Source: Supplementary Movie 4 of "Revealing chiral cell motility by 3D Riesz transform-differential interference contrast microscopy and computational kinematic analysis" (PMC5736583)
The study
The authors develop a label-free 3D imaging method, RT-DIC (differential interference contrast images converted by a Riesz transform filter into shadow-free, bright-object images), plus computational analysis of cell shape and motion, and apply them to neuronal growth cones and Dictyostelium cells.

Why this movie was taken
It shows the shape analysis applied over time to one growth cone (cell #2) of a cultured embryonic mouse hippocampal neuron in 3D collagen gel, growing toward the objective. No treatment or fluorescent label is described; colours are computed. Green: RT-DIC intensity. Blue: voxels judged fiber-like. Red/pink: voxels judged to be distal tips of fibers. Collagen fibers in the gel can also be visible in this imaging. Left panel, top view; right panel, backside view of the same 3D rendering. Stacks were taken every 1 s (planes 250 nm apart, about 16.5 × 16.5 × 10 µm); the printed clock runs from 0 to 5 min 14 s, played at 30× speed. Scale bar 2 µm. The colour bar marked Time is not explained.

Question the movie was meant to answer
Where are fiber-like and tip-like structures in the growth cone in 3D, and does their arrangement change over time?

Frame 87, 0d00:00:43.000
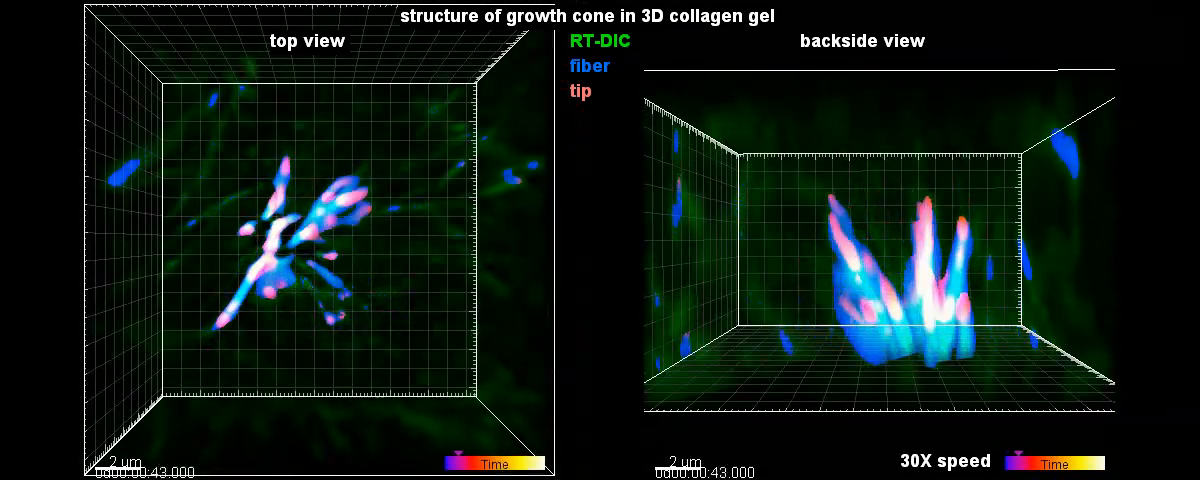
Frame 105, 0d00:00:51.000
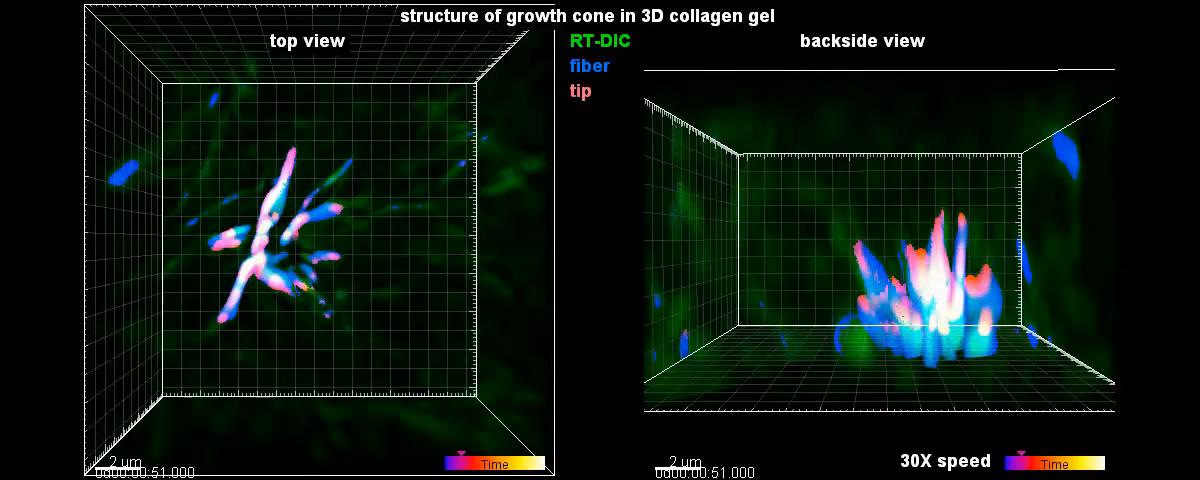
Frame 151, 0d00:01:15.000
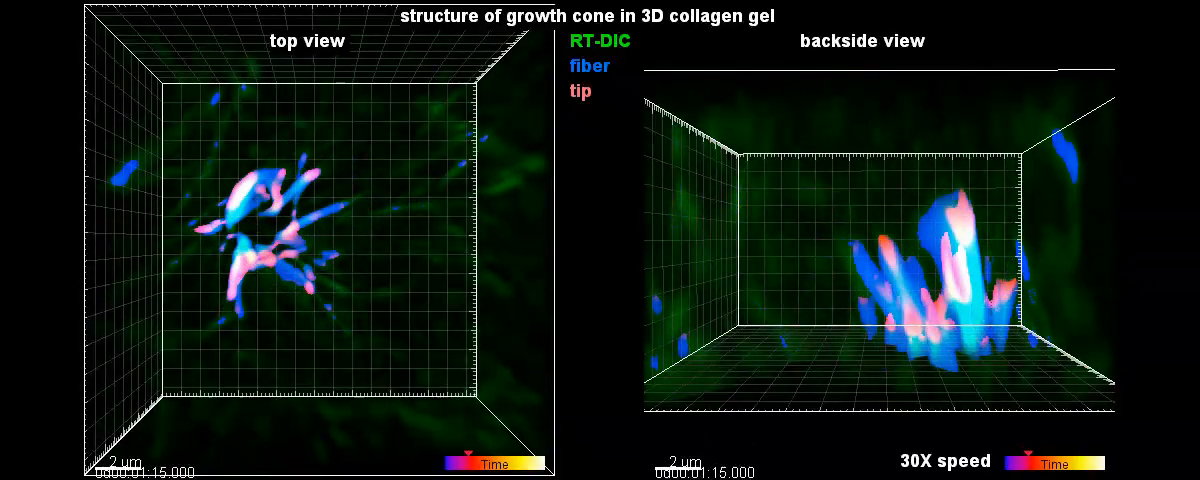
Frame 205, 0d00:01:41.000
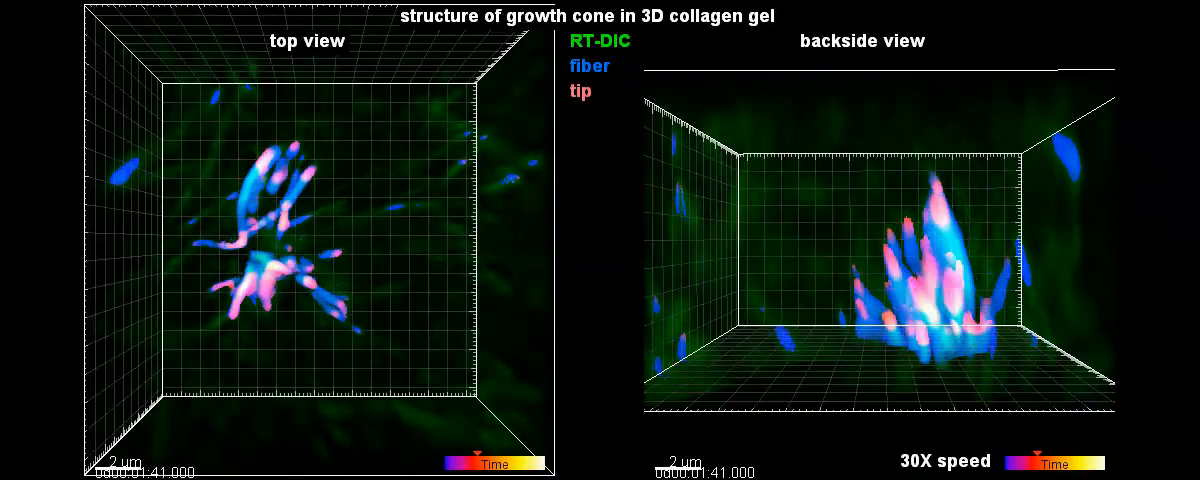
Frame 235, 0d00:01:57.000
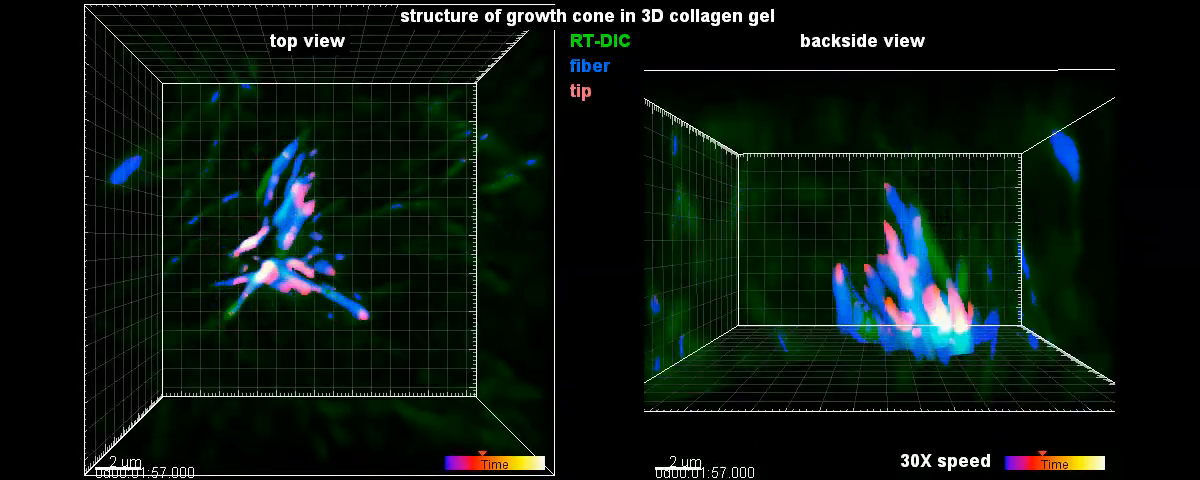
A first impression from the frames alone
Protrusions may sweep around the cone mostly in one rotational sense. Seen in frames: several separate sideways movements in the top view appear to go clockwise. The upper process shifts this way as its form changes between 0:43 and 0:51, between 2:32 and 2:51, in the jump near 3:23-3:24, and between about 3:56 and 4:12. The lower process drifts the same way between 3:26 and 4:12. The thick arm goes from pointing sideways at 4:40 to pointing obliquely downward by 5:14. Established knowledge: directional rotation of filopodia, attributed to motors turning the actin core, has been reported for neuronal growth cones. Inference: the whole cone, including thick arms and not only single filopodia, may carry a rotational bias, and the mass shift toward one flank could be part of it. Against this, the upper process leans the opposite way between 2:52 and 3:11, protrusions turn over so identity is uncertain, and true handedness depends on the rendering orientation.

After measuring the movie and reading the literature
Protrusions sweep both ways, not one way
In this one growth cone some long protrusions really do swing clockwise, but about as many swing anticlockwise (24 against 23 followed), and the cone shows no clear net rotation over five minutes.

A growth cone is the exploring tip of a growing nerve fibre, and its finger-like protrusions constantly extend, bend and vanish. The first reader thought that long protrusions here swing mostly clockwise and that the whole cone, thick arms included, might carry a rotational bias.

The decisive tests, three-dimensional flow on the raw stacks, several cells and motor inhibition, could not be run. What can be measured is the top view of one cell, in two renderings of the same stacks.

Three of the six named swings are confirmed in both renderings. The upper process turns about 44 degrees within two seconds near 3:23 and by a similar amount from 3:56, and the lower process creeps clockwise by about 18 to 24 degrees. The thick arm turns about 10 degrees in one rendering and not in the other, and mostly fills in by eye. The two earlier upper-process swings are not confirmed by number.

The list is also selective. The upper process leans back anticlockwise by about 40 degrees between 2:51 and 3:20, so the 3:23 snap is largely a return stroke. Of the followed tracks 24 moved clockwise and 23 anticlockwise; of those moving at least 8 degrees, 8 and 9. Moving pixels split 49.9 to 50.1 percent. Net rim rotation was 6 to 8 degrees in five minutes, with intervals spanning zero. Thick structures gave slightly negative values in both renderings. The method recovered imposed rotations of 0.2 degrees per frame, with 0.1 borderline.

Some results lean the other way. Thin structures are slightly clockwise in both renderings without excluding zero, one of ten choices of centre marginally excludes zero, the lower half drifts clockwise by about 30 degrees, and large tracks in Movie 3 are 11 against 5. The sector pattern matches a small up-left shift of the picture. A weak bias below about 0.1 degrees per second is therefore not excluded.

The source paper reports something different for this cell: right-screw rotation about the axes of filopodia, 1 to 2 degrees per second on average against a scatter of about 55 (histogram; Fig. 4). As the cone grows toward the objective, that should look anticlockwise from above, unless the image is mirrored (inference). Filopodia of mixed sense are described in other cells.

I conclude that protrusions in this cone swing both ways and that a one-way sweep is not shown. Why each one swings is untested.

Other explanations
1) Weak CW bias of thin protrusions, below about 0.1 deg/s. For: thin-structure estimates +0.053 and +0.038, positive Movie 3 values for all five centres. Against: balanced tracks and pixels in main, negative fibre-turning estimates in both movies, CIs include zero in nine of ten centre choices; the two renderings are one data set. Probability about 0.12.

2) The paper's right-screw filopodial rotation, seen as a CW sweep. For: reported for this cell. Against: a right-handed screw pointing at the viewer turns anticlockwise; cones were chosen extending toward the objective of an upright microscope, and the top view has the layout of the raw frontal image in Fig. 2b. So CCW is expected unless the camera image is mirrored, which is untested. The paper's axes are those of single filopodia. Probability that it explains the CW sweeps: about 0.05.

3) Artefact. Large frame differences at 91, 181, 271, 361, 451 and 541 look like codec key frames. Frame 91 falls inside the 0:43-0:51 event and 451 inside the lower-process drift; the 3:23 and 3:56 swings contain none. The three confirmed events are continuous in time and recur in Movie 3, which argues against it. Probability about 0.03.

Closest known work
PMC5736583 (source, opened): nearest. Same cell; right-screw rotation about filopodial axes. Differs: no whole-cone sweep, and the expected sense in this view is opposite to the reader's.

PMC8960877 (opened): in other cell types, of 68 filopodial tips 51% rotate anticlockwise, 9% clockwise and 40% unclear seen from the tip; myosin V or X silencing slows rotation and makes its sense more random. Same: mixed senses. Differs: cell type, single filopodia.

PMC5891590 (opened, review): cites Tamada 2010 and the source for right-screw rotation.

PMC2819689 (Tamada 2010): tried, not in the open collection.

Left as new: nothing established. Only a measured absence of a large net sweep in one projected movie.

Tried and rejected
The first flow script returned no output and was rerun in parts.

The one-step time-reversal check did not invert cleanly: main reversed 0.021 against forward 0.137, and Movie 3 0.008 against -0.007 on the same subset. Both differ from exact sign reversal by amounts that are large beside the mean in main, so single jump frames matter there. A jump near 175 s carries much of main's net (window 167-209 s +11 deg, Movie 3 +3.5); clipping removes it and leaves 0.001.

PCA of the upper region failed at 0:43-1:10 and partly at 2:32-2:51. Track linking fragments protrusions, so track counts are not counts of distinct protrusions.

Reading sector differences as rotation was rejected because they match translation. Time-shuffled flow was not used: block bootstrap was used instead.

